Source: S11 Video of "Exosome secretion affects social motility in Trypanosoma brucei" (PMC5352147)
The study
The authors work with the insect-stage (procyclic) form of the parasite Trypanosoma brucei. They silence SmD1, a core protein of the spliced leader RNA particle, by inducible RNAi, which disturbs trans-splicing. They study the vesicles cells release and test whether these have any effect on social motility, the group movement of parasites on semi-solid agar, where wild-type colonies normally send out radial projections.

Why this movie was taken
To watch a mixed population over time. Wild-type cells (no fluorescent label) were plated 1:1 with SmD1-silenced cells (silenced for 2 days before plating) that express ZC3H41-GFP. Green therefore marks the silenced cells; the grey transmitted-light image shows all cells and the agar surface. Single panel, wide-field time-lapse at room temperature, 76 frames. The printed clock runs from 00:00 to 16:15 hrs, so about 13 min per frame if evenly spaced; how long after plating the clock starts is not certain. Scale bar 500 µm.

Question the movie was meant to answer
How does a colony of wild-type cells mixed with SmD1-silenced cells spread and change shape on the agar, and where are the green cells within it?

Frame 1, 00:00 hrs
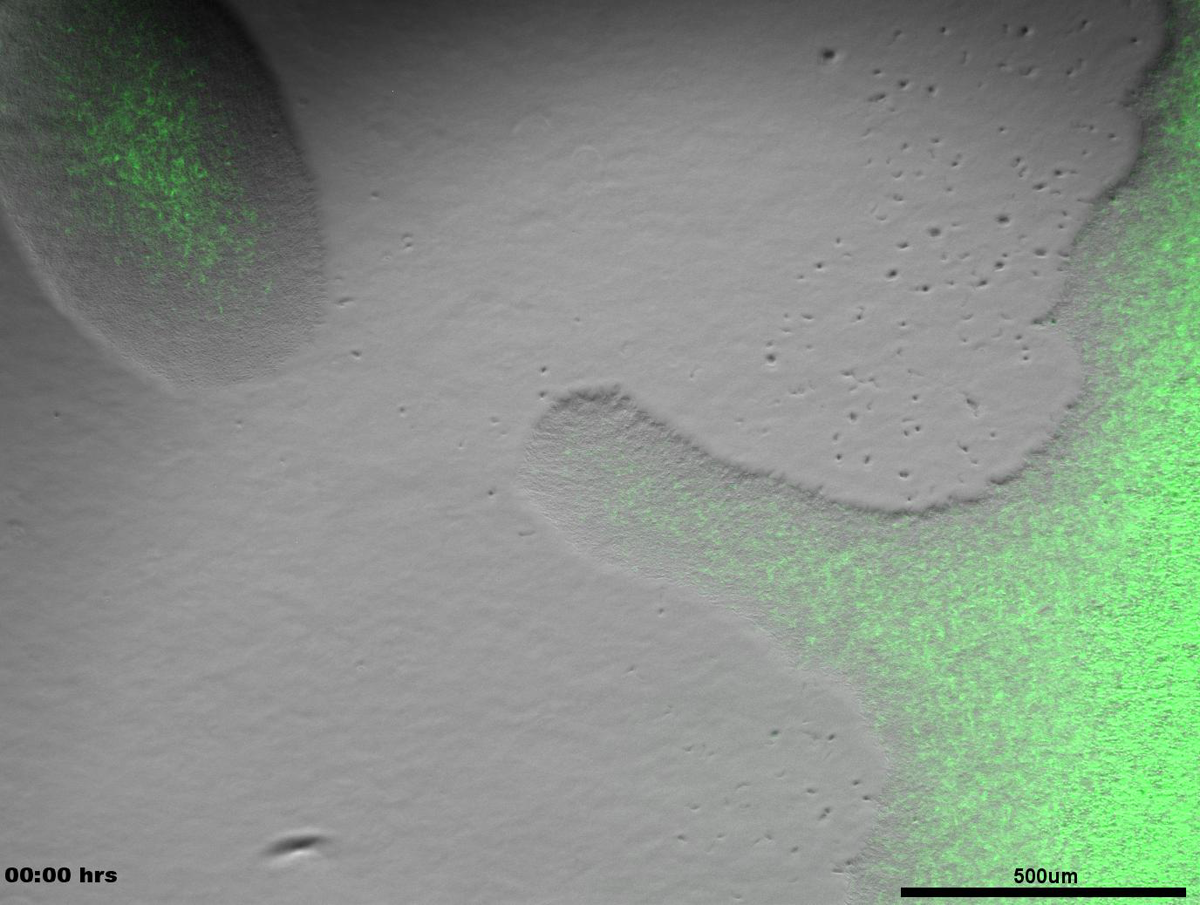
Procyclic *Trypanosoma brucei* are flagellated cells that, on semi-solid agar, live crowded in a thin fluid film. Each cell swims by beating its flagellum, but wild-type communities move as groups, normally sending out radial projections that, in other studies, avoid neighbouring colonies (PMC2813273). Here half the plated cells are wild type and half have SmD1 depleted by RNAi, so their trans-splicing, the step that adds the spliced leader to every mRNA, is disturbed. In other work, splicing-inhibited cells fail to coordinate group movement themselves and repel wild-type groups through exosomes (PMC10482365). ZC3H41-GFP identifies the silenced partners, so the movie can show where they sit as a mixed community moves.

Outward migration has probably already occurred by clock zero: the dense colony has a scalloped margin and one blunt projection, roughly 600 µm long, reaching toward a separate-looking oval community that continues out of view. Silenced cells are abundant in the colony body and extend into the projection, so they are not excluded from it. Their signal thins toward its tip and the colony rim, and in the oval group it is concentrated centrally within a GFP-poor border. Unlabelled wild-type cells probably dominate these edges, although a thinner cell layer or uneven GFP expression could also dim them. One frame cannot show whether either front is advancing.

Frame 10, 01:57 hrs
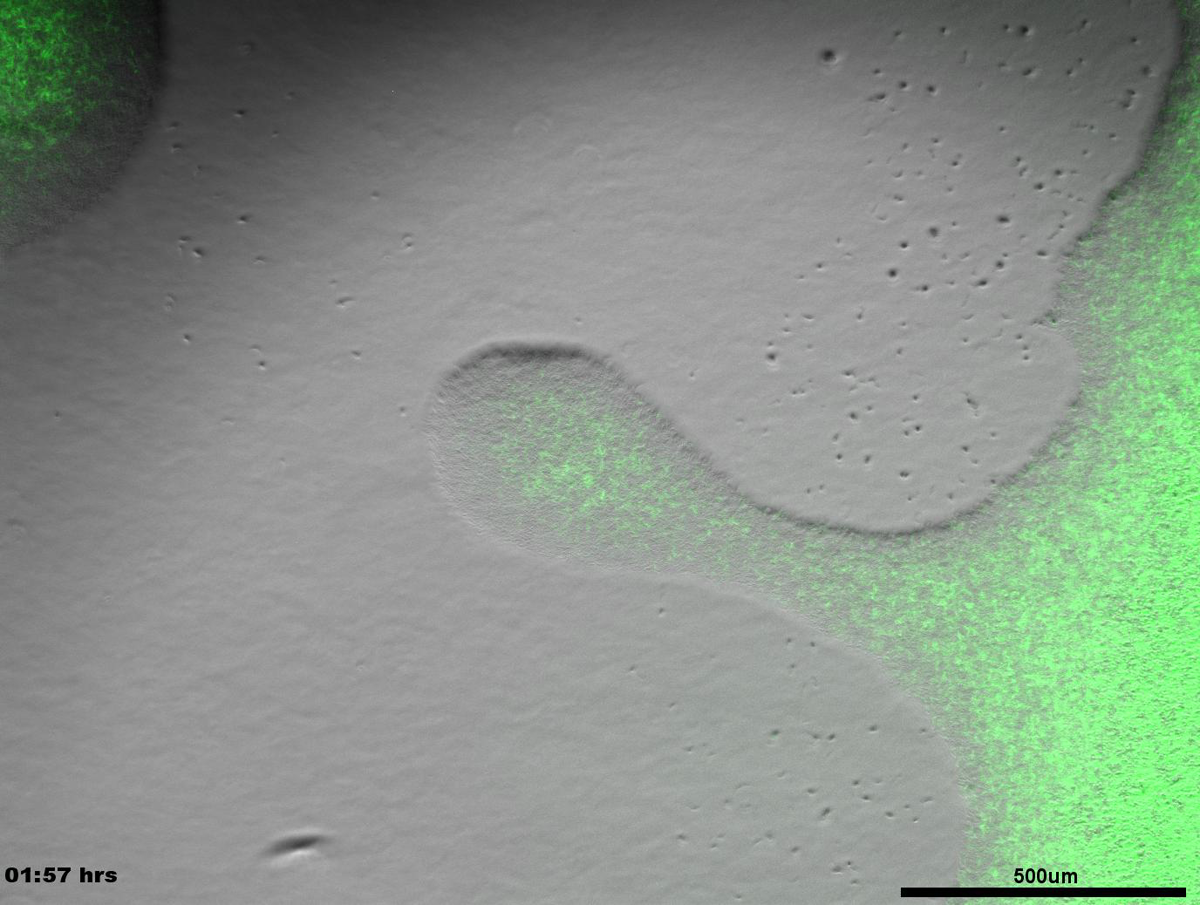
The community is redistributing rather than simply spreading: its projection advances while other margins withdraw. The projection's front moves about 170 µm outward (roughly 1.5 µm/min, far below single-cell swimming speeds), and its head swells as its neck thins and the colony body retreats from the bay below. Cells and film fluid are probably flowing into the head, with the margins smoothing as surface tension rounds the film.

The neighbouring oval group retreats steadily by some 300–400 µm, so the gap widens despite the projection's advance. This fits the mutual avoidance known in social motility, but the main colony also retreats where no neighbour is visible, so general contraction or fluid loss could contribute. Retreat leaves specks, perhaps stragglers or debris; similar specks in the bays at clock zero suggest earlier withdrawal there.

Silenced cells travel with both moves: GFP strengthens in the projection's head and withdraws with the oval, still behind a GFP-poor rim. Stronger signal could reflect crowding or thickening of the cell layer.

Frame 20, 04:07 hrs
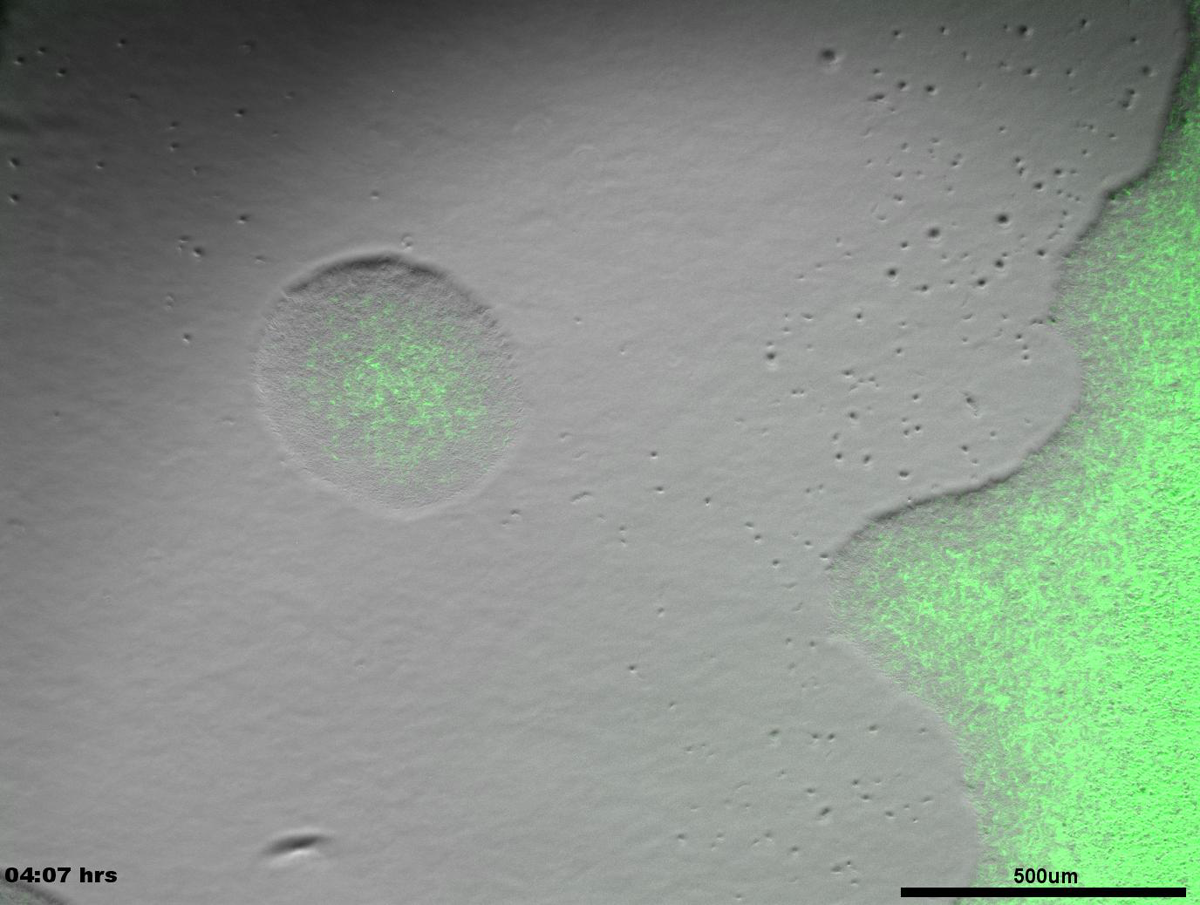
The projection has broken off and now migrates as an independent community. Its neck thins to under 100 µm by 02:36 and has parted by 02:49. The freed group rounds from a teardrop into a disc about 460 µm across, while the colony's stump recoils: its tip withdraws and blunts, and its flank pushes some 30–50 µm back into the bay it had just vacated. Surface tension in the fluid film probably drives the pinching, rounding and recoil, once outward migration and colony retreat have drained the neck.

Rounding alone would not carry the whole disc outward: its front moves faster after separation (about 3 µm/min, versus 1.7 just before), so its cells probably propel it collectively, although release from the neck's pull or film flow over the agar could help. It heads toward the neighbour, which withdraws out of view; this is hard to reconcile with simple mutual avoidance.

Silenced cells travel with the disc. GFP, at first reaching into the neck, becomes nearly central as a GFP-poor rim forms at the new rear edge; it still lies about 25 µm rearward of centre, so the front rim stays the wider one. Thinning at the margin or cell sorting could explain this. New specks along the former neck support the idea that withdrawal leaves stragglers or residue.

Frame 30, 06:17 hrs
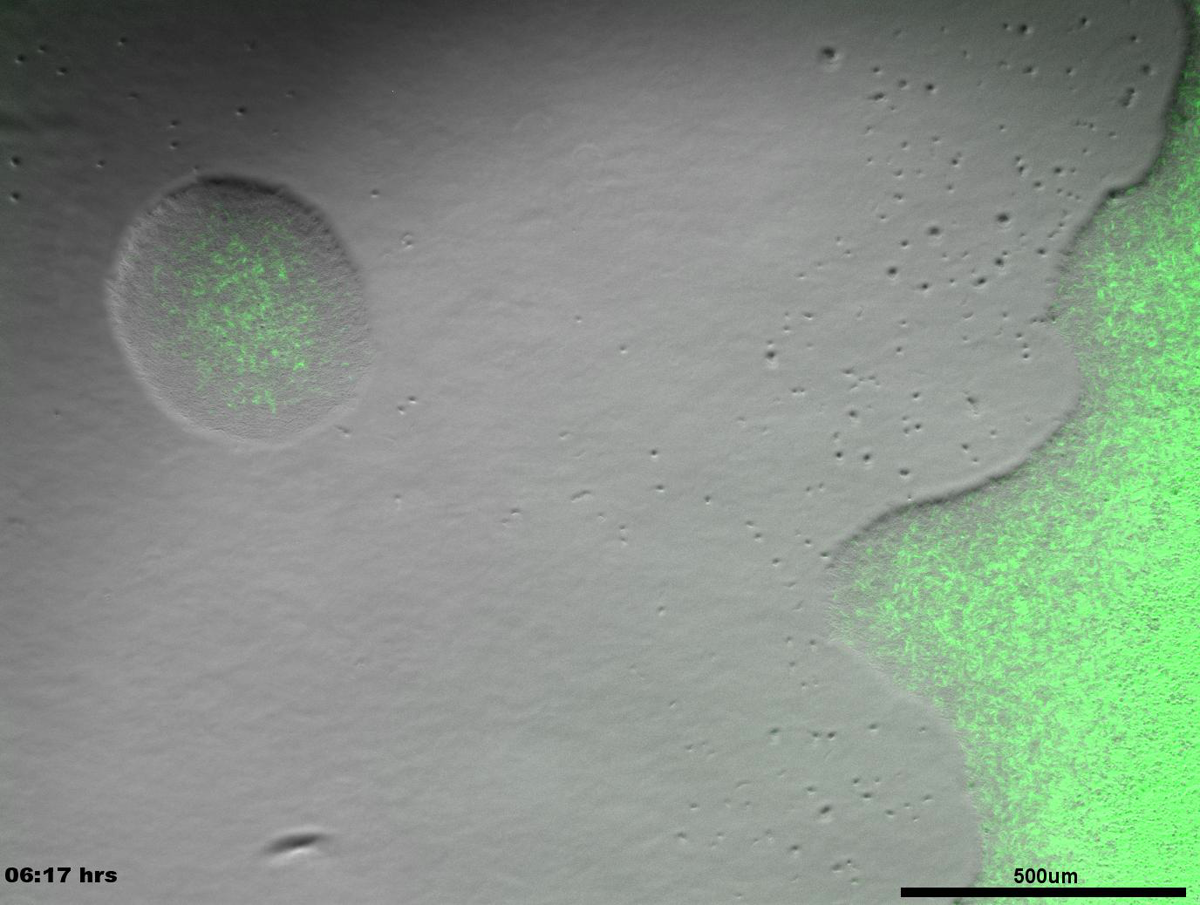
The detached community keeps migrating as a unit, now without any connection to the colony. It moves nearly 300 µm farther outward, averaging about 2 µm/min, somewhat slower than just after separation, while staying about 450–475 µm across. Its whole outline is displaced, so this is translocation rather than spreading: the cells probably push the front while surface tension closes the film behind. The leading flank briefly forms blunt corners that round off again, perhaps where cells push unevenly or the film catches on the agar.

The main colony, including its stump, holds its position. Its earlier withdrawal has therefore largely stopped, so ongoing contraction of the colony is unlikely to drive the disc.

Silenced cells remain mostly central and travel with the group, showing that a mixed community can stay motile, but not which cells supply the force. The GFP-poor rim persists. The disc overruns existing specks and leaves others along its trail, again consistent with stragglers or residue.

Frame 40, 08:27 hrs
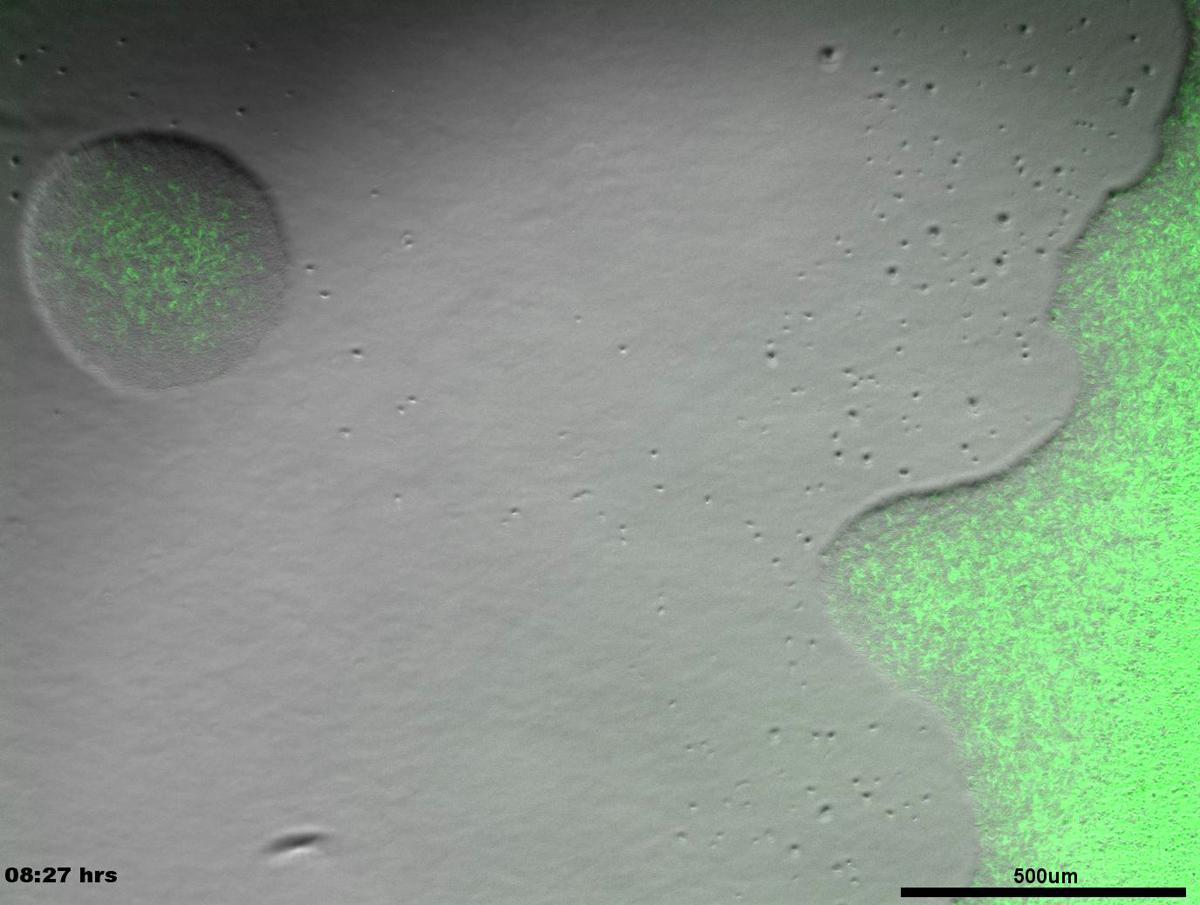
The detached community keeps migrating away from the colony, but more slowly. Its centre moves about 170 µm in just over two hours (1.3 µm/min, against about 2 before) while it stays near 460 µm across. The main colony and its stump barely shift, so propulsion probably still comes from cells within the disc. Weaker collective pushing, less lubricating fluid or greater drag could explain the slowing; none can be measured here.

The rear edge hangs on one spot from about 07:22, is drawn into a small point there by 08:01, and then releases to leave specks and a rounded margin. This looks like a fluid boundary snagging on the agar and snapping back under surface tension, and it strengthens the idea that the withdrawing margin leaves stragglers or residue.

Silenced cells spread beyond the centre and toward the leading edge, narrowing the GFP-poor front rim. They are therefore not stably excluded from the front, which weakens sorting as an explanation; internal mixing or a changing layer thickness fits better.

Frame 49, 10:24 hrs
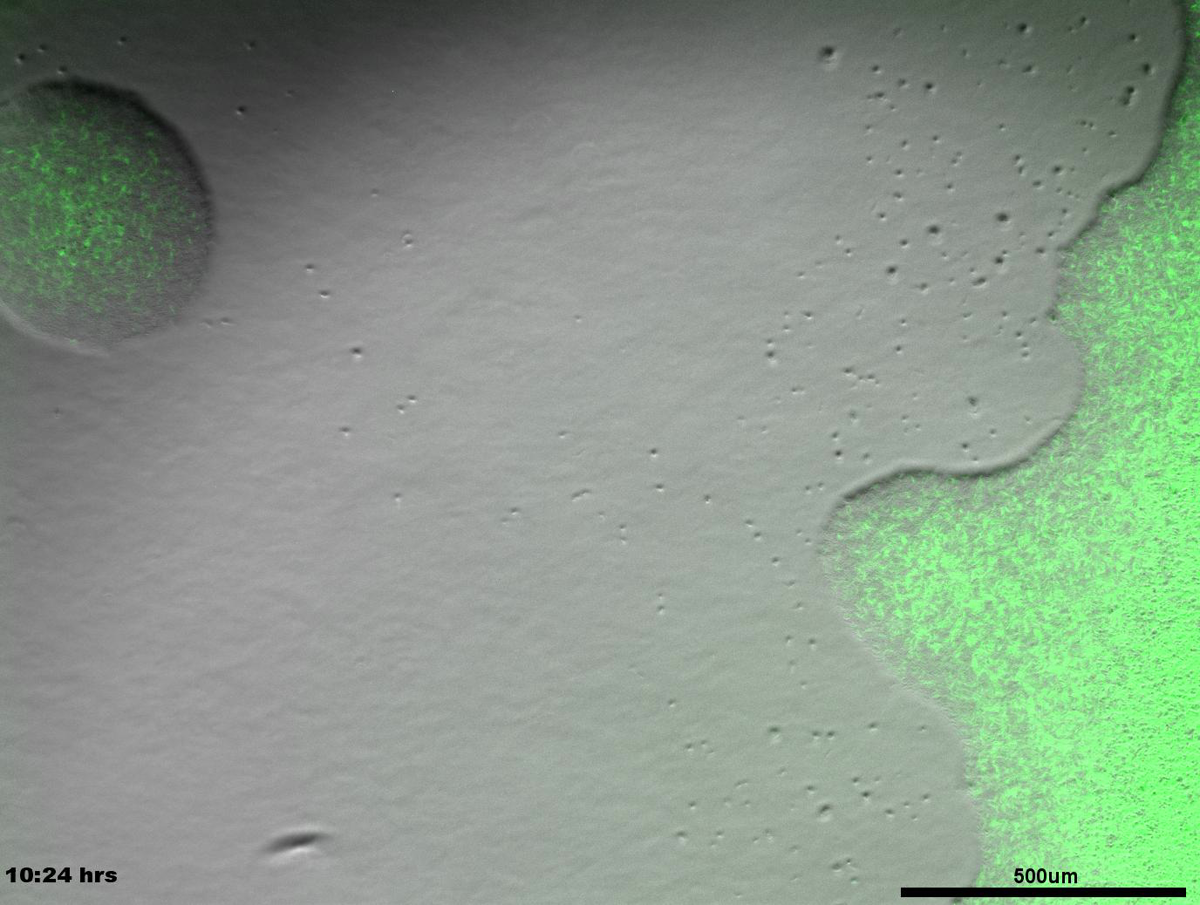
The detached community keeps crawling away from the colony at an undiminished pace. Its centre moves about 150 µm in two hours (roughly 1.3 µm/min, as before), so the earlier slowing has levelled off rather than become a stall. Its leading edge is now passing out of view.

Its rear margin catches at two neighbouring points by 09:32, giving it a truncated corner, then rounds off and leaves fresh specks just behind it. This repeats the snag-and-release seen earlier and strengthens the case that the retreating film sheds cells or residue.

Silenced cells remain abundant inside the disc and extend toward its forward side, while the rear keeps a broad GFP-poor rim. The front rim can no longer be judged.

The main colony is not entirely static: the stump's flank bulges some 40 µm into the adjoining bay, angular at first and then smoother, while its tip barely advances. Cells probably push locally outward there, although film redistribution could also do this. GFP-positive cells fill the bulging region, so silenced cells again accompany the moving margin.

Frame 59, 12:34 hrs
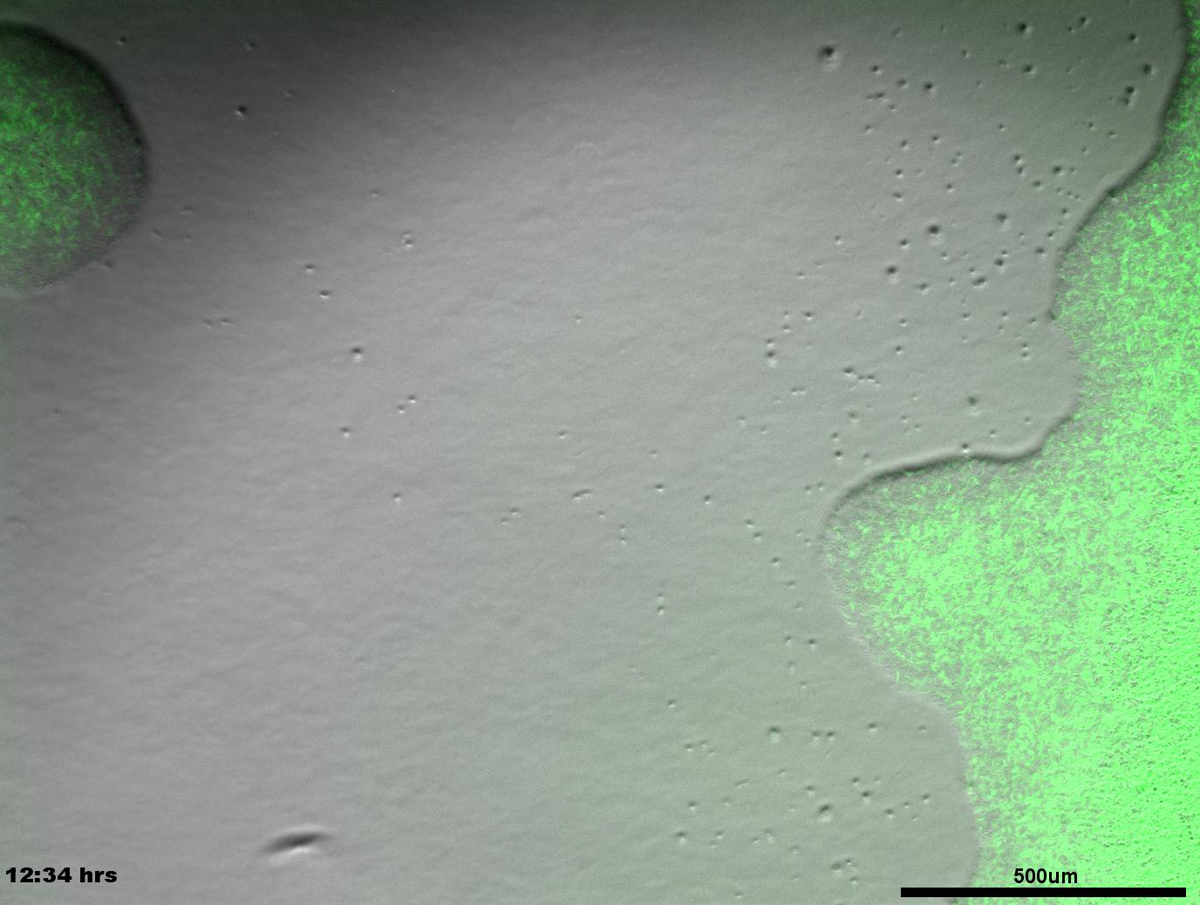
The detached community keeps migrating away from the colony at nearly the same pace. Its visible rear edge shifts about 150 µm in 2 h 10 min (roughly 1.2 µm/min), taking almost half the disc out of view. Such steady motion fits sustained collective pushing by cells, although film flow cannot be excluded.

The rear margin again catches on the agar, forming a point by 11:29 that releases by 11:55 and leaves a small mark. It then forms a second corner by 12:08, with another mark behind it at 12:34. This repetition further supports pinning and release of the fluid boundary, with stragglers or residue left behind.

Silenced cells still travel within the disc, behind a GFP-poor rear rim.

The main colony's stump pushes its flank another 20–30 µm into the bay near its base but only about 10 µm nearer its tip, which stays put, and the scalloped margin beyond the bay smooths. The community is therefore slowly filling the bay rather than extending outward; local cell pushing and surface tension probably both contribute. GFP-positive cells lie close behind the advancing flank, so the silenced partners still accompany it.

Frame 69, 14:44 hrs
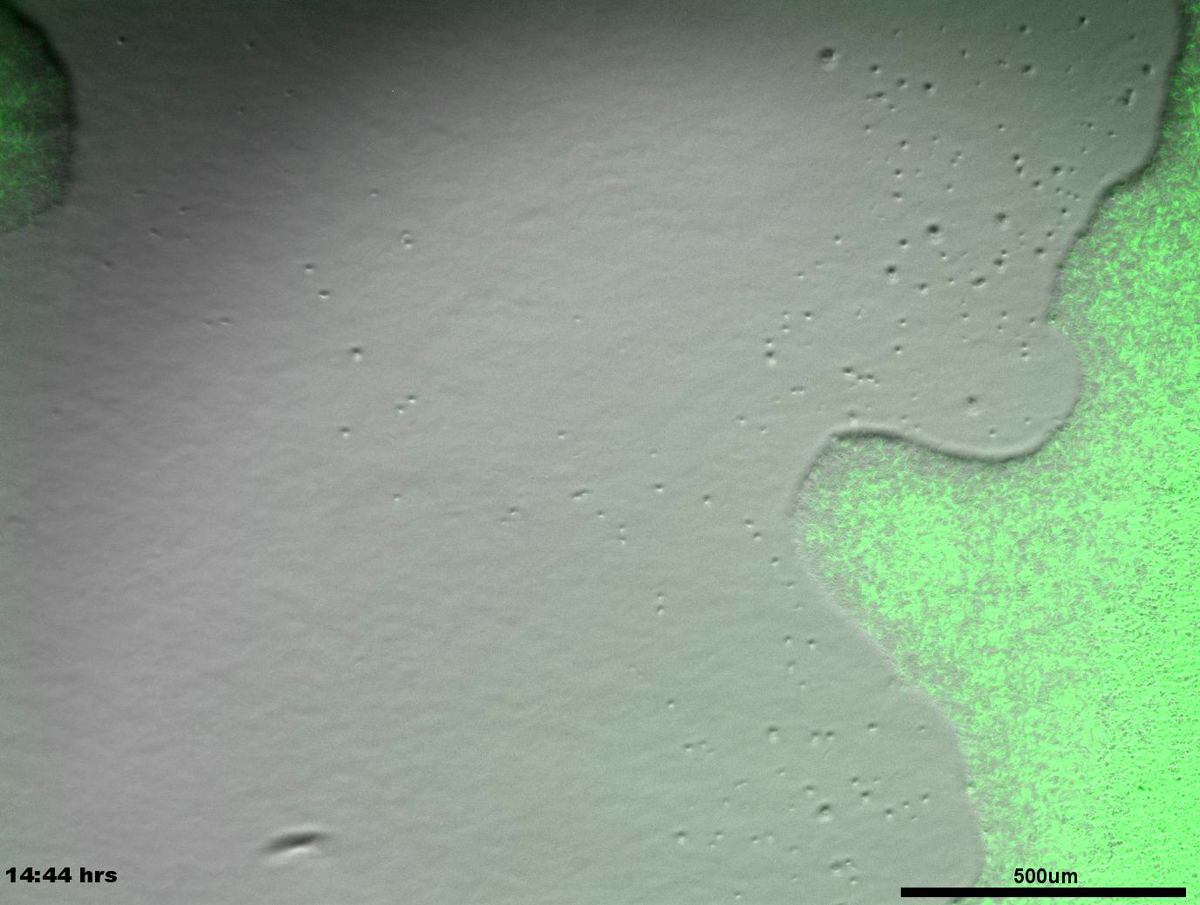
The main colony's stump resumes outward migration after holding its tip still for most of this movie's later hours. Its flank leads: the shoulder pushes about 70 µm into the bay and squares off into a corner by 13:39, while the tip stays in place until about 14:05. The tip then moves some 50 µm in 40 minutes (1.2 µm/min), close to the detached disc's recent pace. Cells behind a pinned margin probably keep pushing until the film boundary gives way, although fluid redistribution could add to the surge.

As the tip starts to move, the floor of the bay, which had been creeping outward, reverses and draws back about 20 µm. The opposite flank barely moves, still held at a kink. The colony is therefore extending directionally, not swelling evenly, and the new lobe is probably fed by cells and fluid drawn partly from the neighbouring margin. The advancing shoulder covers several specks.

Silenced cells follow into the new lobe, behind a thin GFP-poor border, so their presence does not prevent renewed projection; which cells supply the force remains unresolved.

The disc keeps migrating, its visible rear edge shifting about 125 µm. Too little remains in view to interpret its dimmer GFP.

